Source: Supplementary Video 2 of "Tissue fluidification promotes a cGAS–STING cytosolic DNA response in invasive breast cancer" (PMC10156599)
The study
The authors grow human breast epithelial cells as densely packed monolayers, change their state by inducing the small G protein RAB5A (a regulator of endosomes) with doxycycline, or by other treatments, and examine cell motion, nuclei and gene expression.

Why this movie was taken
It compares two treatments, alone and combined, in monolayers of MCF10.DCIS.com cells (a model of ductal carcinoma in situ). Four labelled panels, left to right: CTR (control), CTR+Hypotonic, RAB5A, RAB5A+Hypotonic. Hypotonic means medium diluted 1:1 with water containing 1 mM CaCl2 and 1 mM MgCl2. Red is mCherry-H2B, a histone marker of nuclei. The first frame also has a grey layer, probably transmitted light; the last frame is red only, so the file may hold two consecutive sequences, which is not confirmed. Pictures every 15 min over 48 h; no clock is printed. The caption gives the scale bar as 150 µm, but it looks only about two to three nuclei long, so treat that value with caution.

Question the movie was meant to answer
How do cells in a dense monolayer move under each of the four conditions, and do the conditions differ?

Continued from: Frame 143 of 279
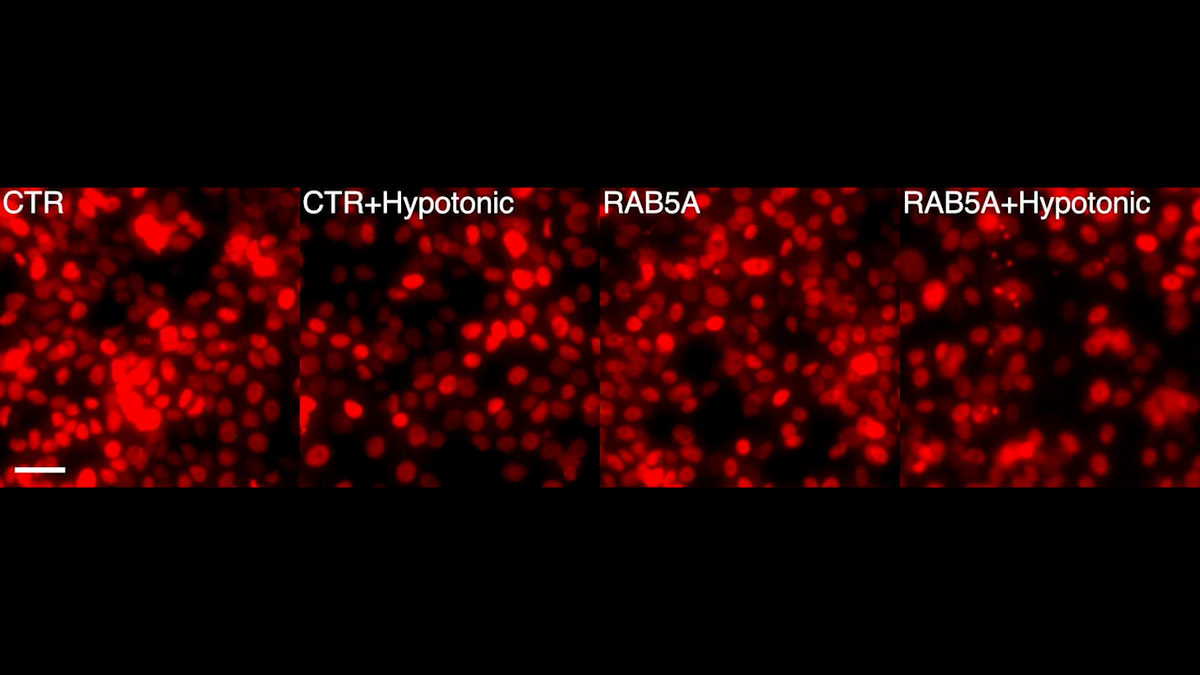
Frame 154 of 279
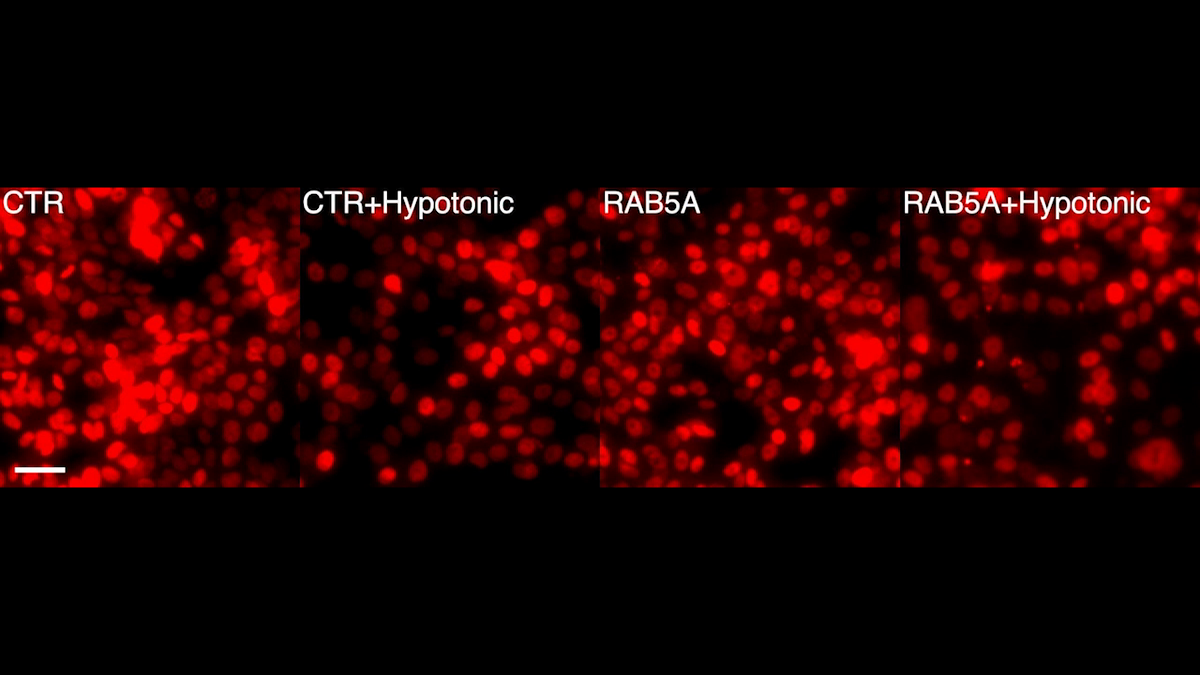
The RAB5A+Hypotonic cells are still moving together, but their flow now slows and turns. A bright H2B nucleus travels about two to three nuclear lengths, then veers sideways with a bright neighbour, while a nucleus ahead covers a similar distance before almost stopping. The giant nucleus, which had shifted little, is carried along again at unchanged size. A three-nucleus cluster separates early in the flow. The sheet is therefore still fluid but its direction is not fixed, probably because neighbours realign their crawling as local stresses change. The lead nucleus briefly looks notched, then rounds up, suggesting deformation or overlap with a dim neighbour.

CTR+Hypotonic cells move unevenly: most drift only about one nuclear length and some pack into a dense group, though one lower nucleus covers two to three. RAB5A cells have slowed to about one length; they close the upper dark patch, though a bright clump nearby persists. CTR's upper pile stays caged and its lower heap loosens only slightly. The combined treatment still carries its cells about twice as far as hypotonic medium or RAB5A alone.

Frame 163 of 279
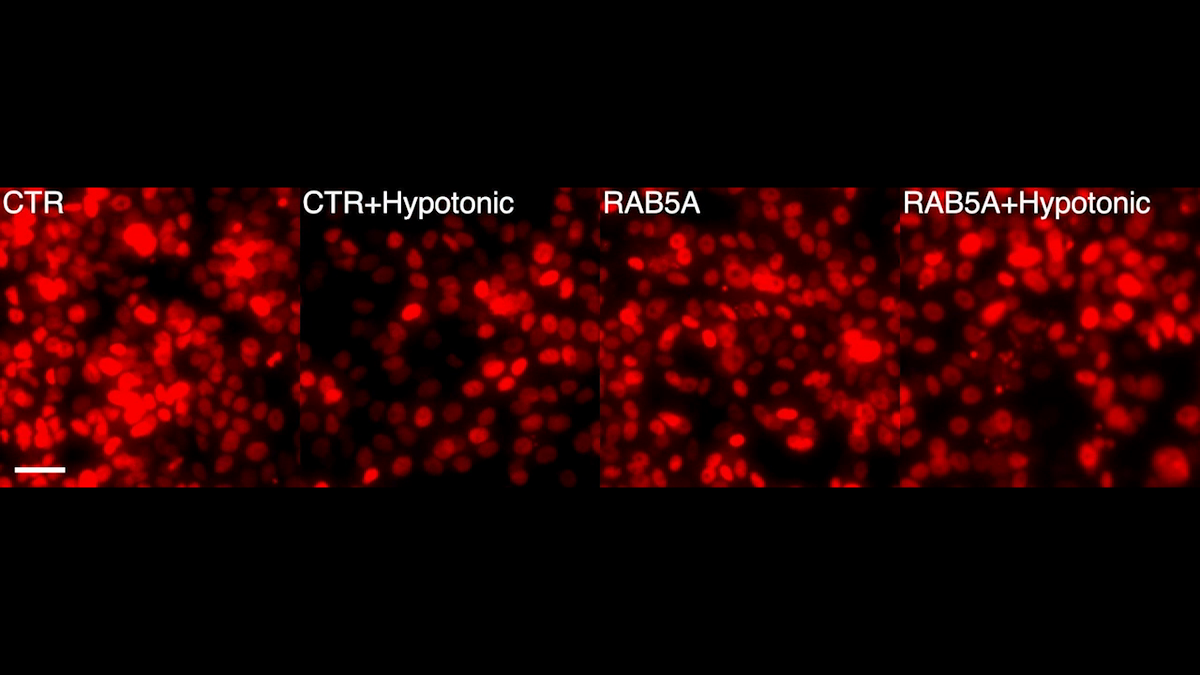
The RAB5A+Hypotonic sheet has shifted from long-range streaming to slower, uneven flow with transient crowding. The bright H2B nucleus that had veered now creeps only one to two nuclear lengths, while bright nuclei above it first pack into a blurred bar. Late in the interval the bar breaks up, and a pair of bright neighbours surges about a nuclear length and closes in on that slower nucleus. Such unequal shifts argue against simple stage drift; cells are probably compressing where flow meets resistance, then yielding as junctions and traction rearrange. A compact bright body drifts with its neighbours, perhaps an apoptotic fragment, and the giant nucleus barely moves.

CTR+Hypotonic cells also move, typically just over a length, so the combined treatment's lead is now small. RAB5A cells reshape the lower dark area, but their bright clump stays put. CTR's piles only compact or loosen locally, remaining caged, yet their cells keep dividing: at least two nuclei condense into plates and split. One CTR+Hypotonic plate also splits into sister bars, so dilution has not blocked mitosis.

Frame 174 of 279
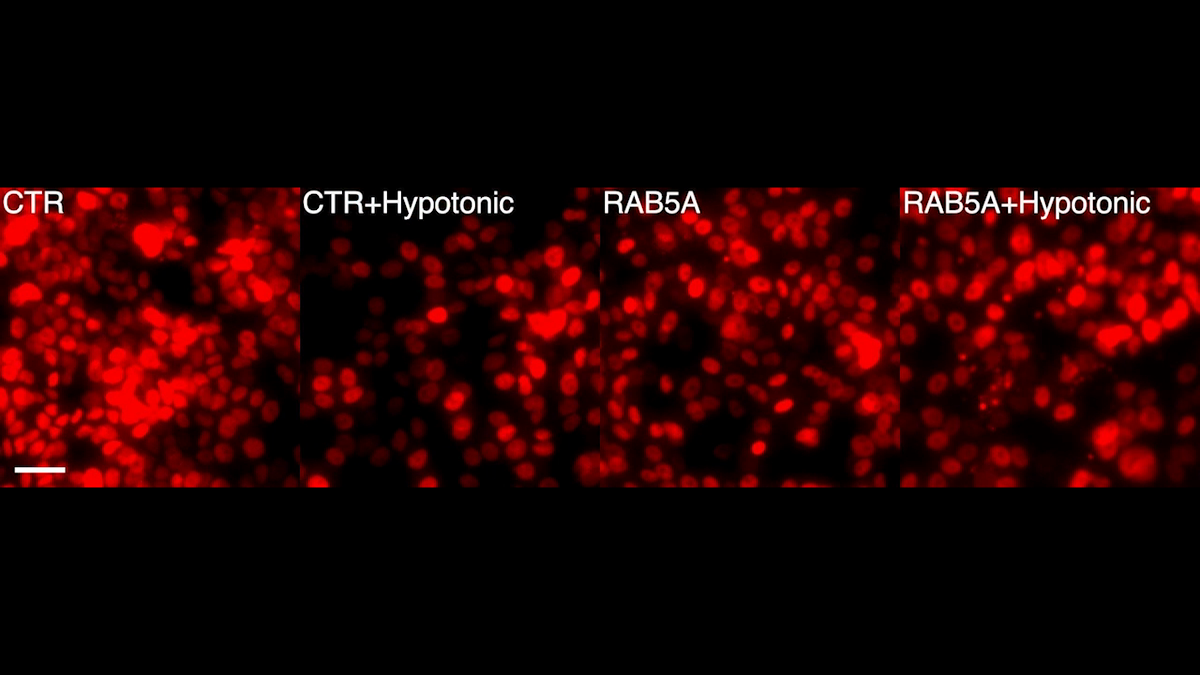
The RAB5A+Hypotonic cells now swirl locally instead of streaming straight. The giant H2B nucleus, nearly still before, follows an arc: it first drifts back against the earlier stream by about one and a half ordinary nuclear lengths, turns sideways, then heads downstream again. A neighbouring ring-like nucleus follows a similar curve, while two bright nuclei beside them press into an overlapping cluster and are carried around. Crawling directions are probably reorienting together as junctions transmit local resistance. A small field shift could add to the final, widely shared step, but not to the earlier unequal paths.

Nearby, an oval nucleus gives way early to a group of small granules that drifts with its neighbours, which strengthens the case for apoptotic fragmentation; its cause is unknown.

CTR+Hypotonic cells drift together by about one nuclear length, not far behind the combined treatment in net travel. RAB5A cells loosen an upper cluster and reshape the dark areas around a persistent bright clump. CTR's piles stay caged, so its cells mostly jostle in place.

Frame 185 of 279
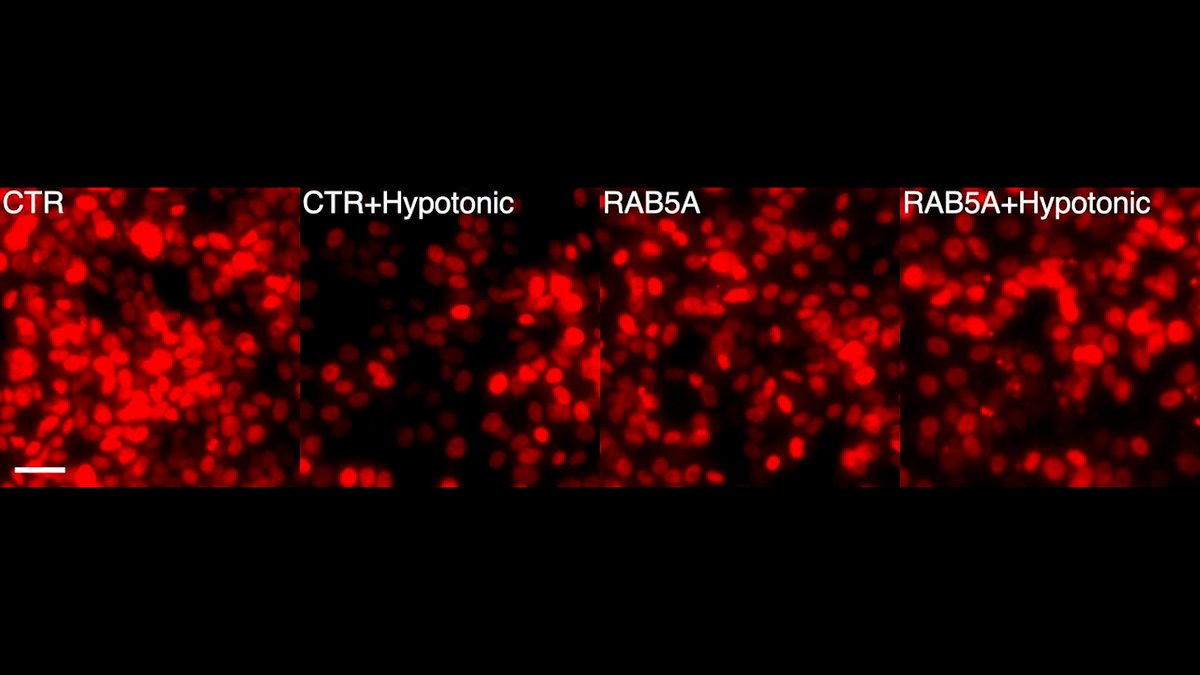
The RAB5A+Hypotonic cells keep turning as a locally coordinated group. Several bright H2B nuclei first move together by up to about one nuclear length, then veer or double back together, while the labelled band bends into an arch around a dark patch. Junctions probably spread resistance between neighbours, so their crawling realigns. One bright nucleus at the patch's edge lengthens as it turns back; shear or squeezing could stretch it, but an overlapping neighbour might look alike. The giant nucleus is no longer identifiable, probably carried out of the field, since its neighbours moved that way.

CTR+Hypotonic cells drift one to two nuclear lengths toward their crowded side, pulling away from a widening area with few bright nuclei. They now at least match the combined treatment in net travel. RAB5A's long-lived clump finally opens into separate nuclei, so that crowding was slow to relax rather than permanent. In CTR, one upper pile loosens and the lower heap spreads while another pile stays put: its cages yield locally, without sheet-wide flow.

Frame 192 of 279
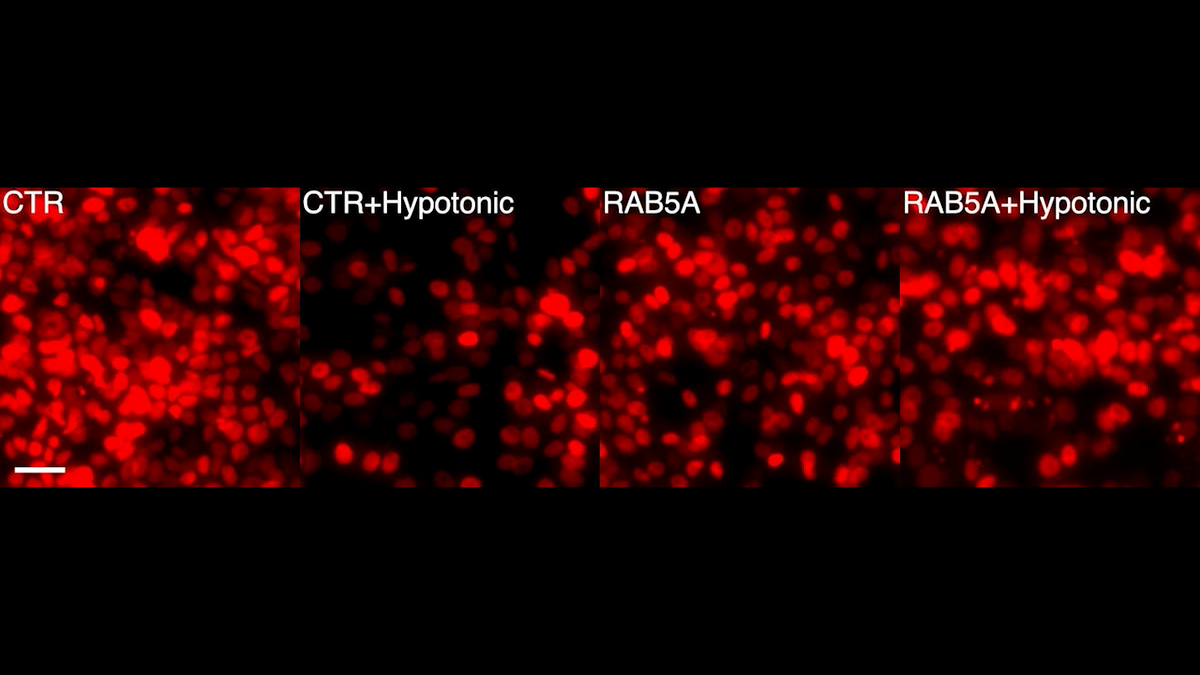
The RAB5A+Hypotonic cells resume joint movement and then crowd together, so their turning phase gives way to uneven flow. The bright arch breaks into separate nuclei. A bright H2B nucleus travels about one and a half nuclear lengths, slowing near the end as it closes on a pair that first backs up and then creeps the other way. A ring-like nucleus passes them by about two lengths. Cells are probably still crawling together, but pile up where those ahead resist, while junctions yield enough to let others slip past. Small bright bodies persist nearby, with no clear wave of new fragmentation.

CTR+Hypotonic cells now converge: upper nuclei and a lower trio each move about one length toward each other, which argues against stage drift. A narrow, bright rod appears in the crowded group, probably a metaphase plate, suggesting that cells still enter mitosis in diluted medium.

RAB5A nuclei regroup around a persistent dark patch, while CTR's upper pile stays caged. Net travel in the two hypotonic sheets remains similar.

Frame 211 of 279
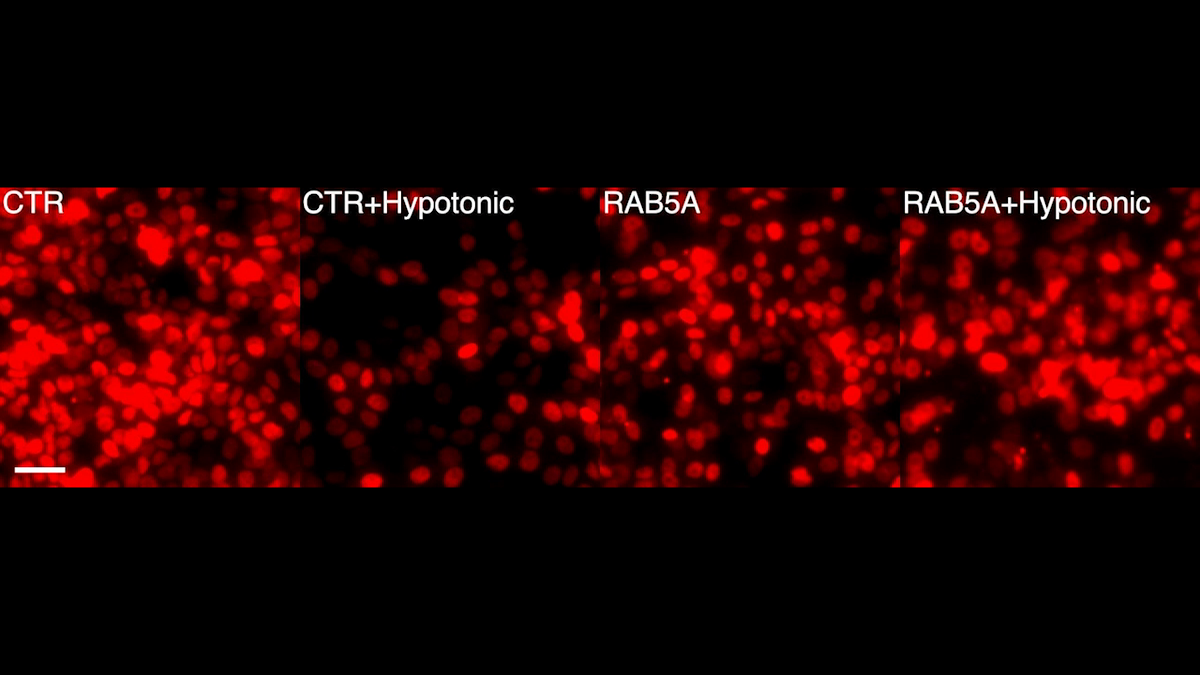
The RAB5A+Hypotonic sheet flows again, but along a swaying path. A bright H2B nucleus advances almost two nuclear lengths toward the sparsely labelled area, swings sideways by a similar distance, then swings back. A lead cluster covers about two lengths early and then nearly stalls, while cells behind pack into a blurred heap beside it. Because neighbours sway by different amounts, stage drift alone cannot explain this. Cells are probably realigning their crawling as junctions pass resistance back from the stalled front. Small bright bodies, probably apoptotic fragments, ride along in the flow.

CTR+Hypotonic cells move unevenly. A bright nucleus sways out about one length and back, ending near its start, but most cells make real headway, typically just over one length in four hours and two to three along the lower side, where neighbours head broadly the same way. The area with few labelled nuclei widens and the lower crowded group spreads. The combined treatment leads only modestly.

RAB5A cells narrow the persistent dark patch as a bright nucleus shifts about one length toward it. CTR's upper pile stays caged, and its other heaps only compact or loosen locally.

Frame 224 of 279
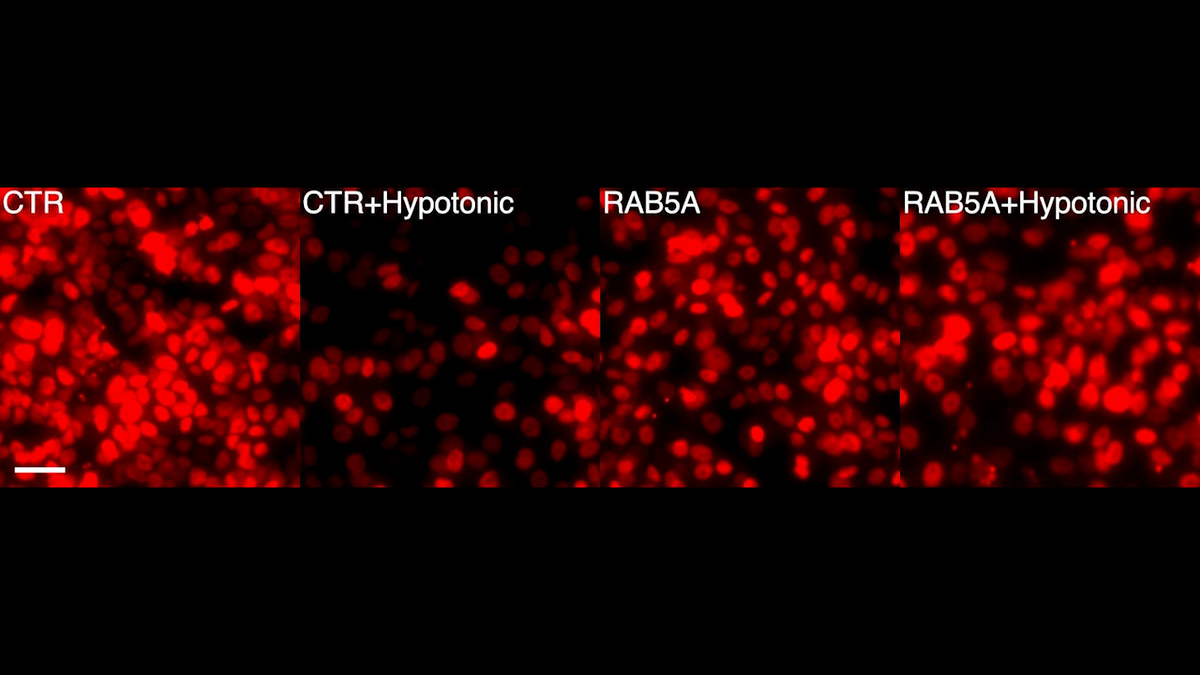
The RAB5A+Hypotonic cells are exchanging neighbours locally, with little long-range flow. A brightly H2B-labelled nucleus and an oval one press into a single overlapping body, while the nucleus beneath them slides out sideways. The merged body then reverses and drifts back about one nuclear length, and a second bright nucleus swings toward the crowded side and partly returns. A side-by-side pair nearby pivots end to end yet stays together. Such unequal, reversing paths suggest that cells crawl against one another while their junctions partly hold and partly slip. The blurred heap behind the stalled front loosens into separate nuclei, as expected if compression is relaxing.

CTR+Hypotonic cells crawl about as quickly but get less far: typical nuclei end within about three-quarters of a length of their start, against well over one in the combined treatment, although the crowded group pulls further away from the sparsely labelled area. The two sheets thus now differ more in persistence than in speed. RAB5A cells shift together by about one length and fill much of their persistent dark patch. CTR's upper pile stays caged, while its lower heap opens into distinct nuclei without travelling.

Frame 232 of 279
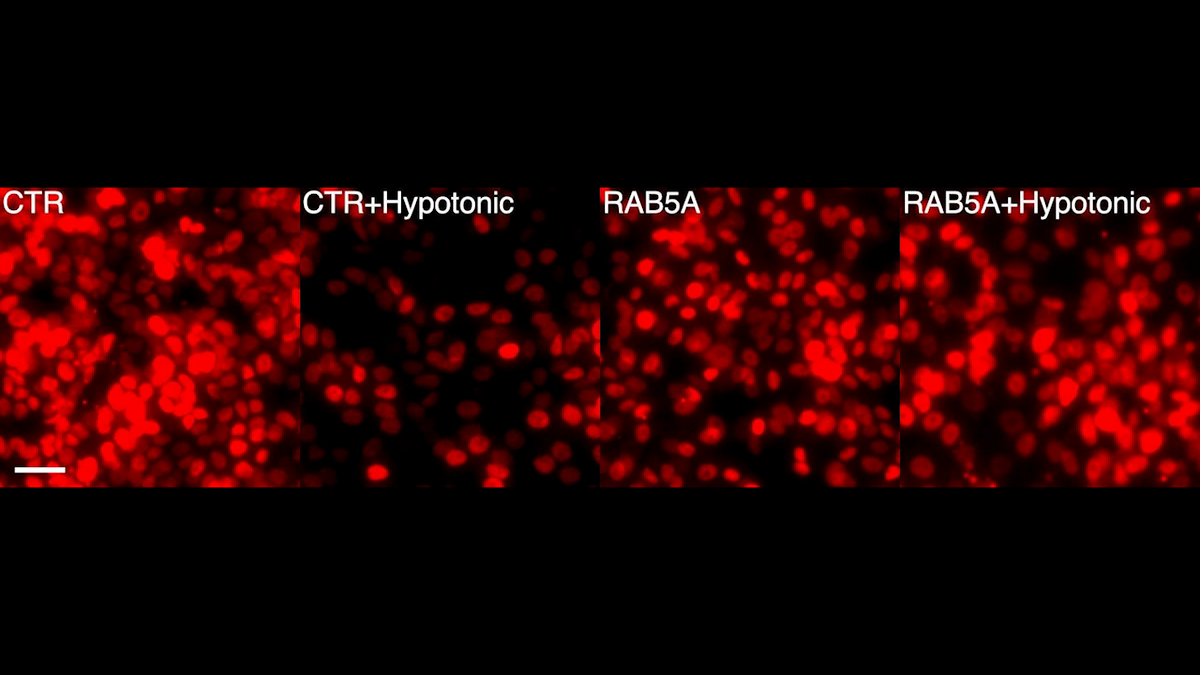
The RAB5A+Hypotonic cells return to joint flow, but along curved, unequal paths. The blurred heap first opens into distinct H2B-labelled nuclei. A large bright nucleus from it then shifts just over one nuclear length toward the crowded side and stacks with a smaller neighbour in a new blurred column. Nuclei below drift outward and turn back, while an oval nucleus pivots upright, meets a bright neighbour and advances about two lengths. The long spindle they form later shortens, probably changing overlap rather than one stretched nucleus. Crowding is therefore relieved and rebuilt within the same flow, as expected if junctions align crawling but slip under compression.

CTR+Hypotonic cells shift about one length, so the combined treatment still leads modestly. There, a compact bright body draws out and comes apart into two nuclei. The pair were already separate before they overlapped, so this is two cells sliding past each other, not a division. RAB5A cells loosen an upper cluster while another clump tightens. CTR's upper pile stays caged, and its lower heap recompacts.

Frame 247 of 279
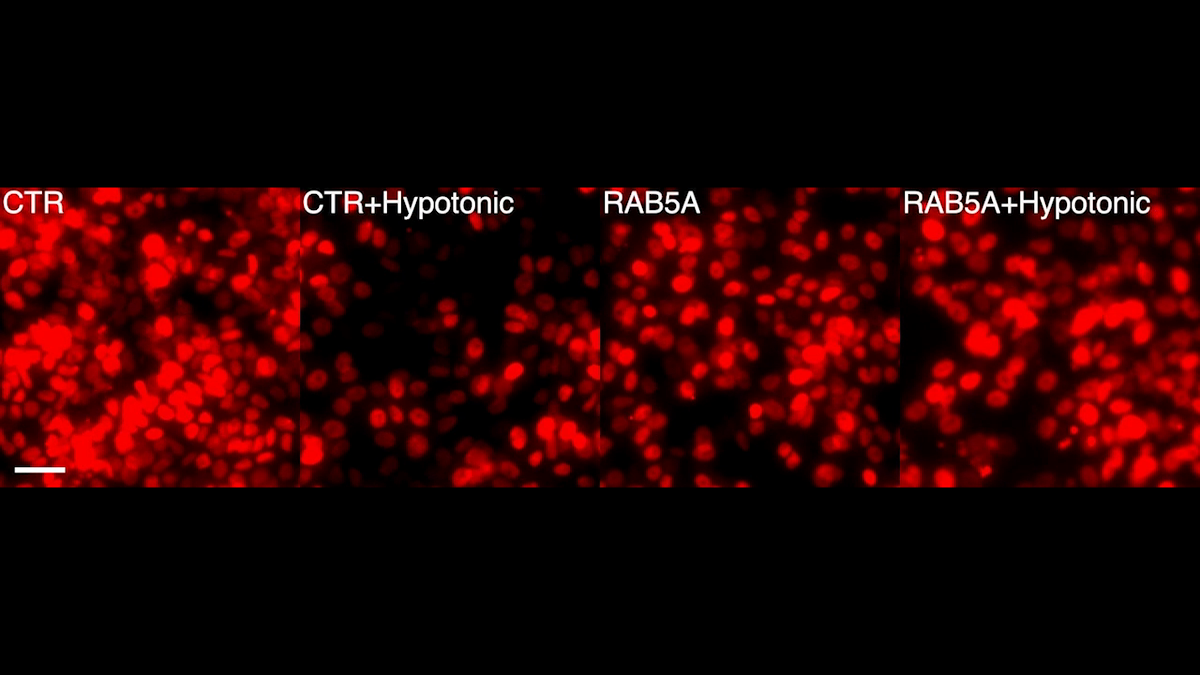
The RAB5A+Hypotonic cells flow together, then turn. A bright H2B nucleus and a ring-like nucleus below it each travel about two nuclear lengths the same way; the ring-like one then doubles back by roughly one length while the bright one swings sideways. A bright cluster behind converges on them and becomes notched, probably overlapping nuclei. Shared drift cannot explain these converging paths, so the cells are probably still realigning their crawling through junctions that slip. A dense bar forms early, then breaks into separate nuclei, so compression relaxes quickly. Small bright bodies emerge beside it, probably apoptotic fragments.

CTR+Hypotonic cells now travel comparably: a lower group moves about two to three lengths toward the crowded side, widening the sparsely labelled area. The combined treatment therefore has no clear lead here. A close, parallel pair of nuclei there forms when two separate cells slide together, so it is not a pair of new sisters.

RAB5A's tightened clump loosens as the dark areas reshape. CTR's upper pile stays caged; its lower heap merely elongates.

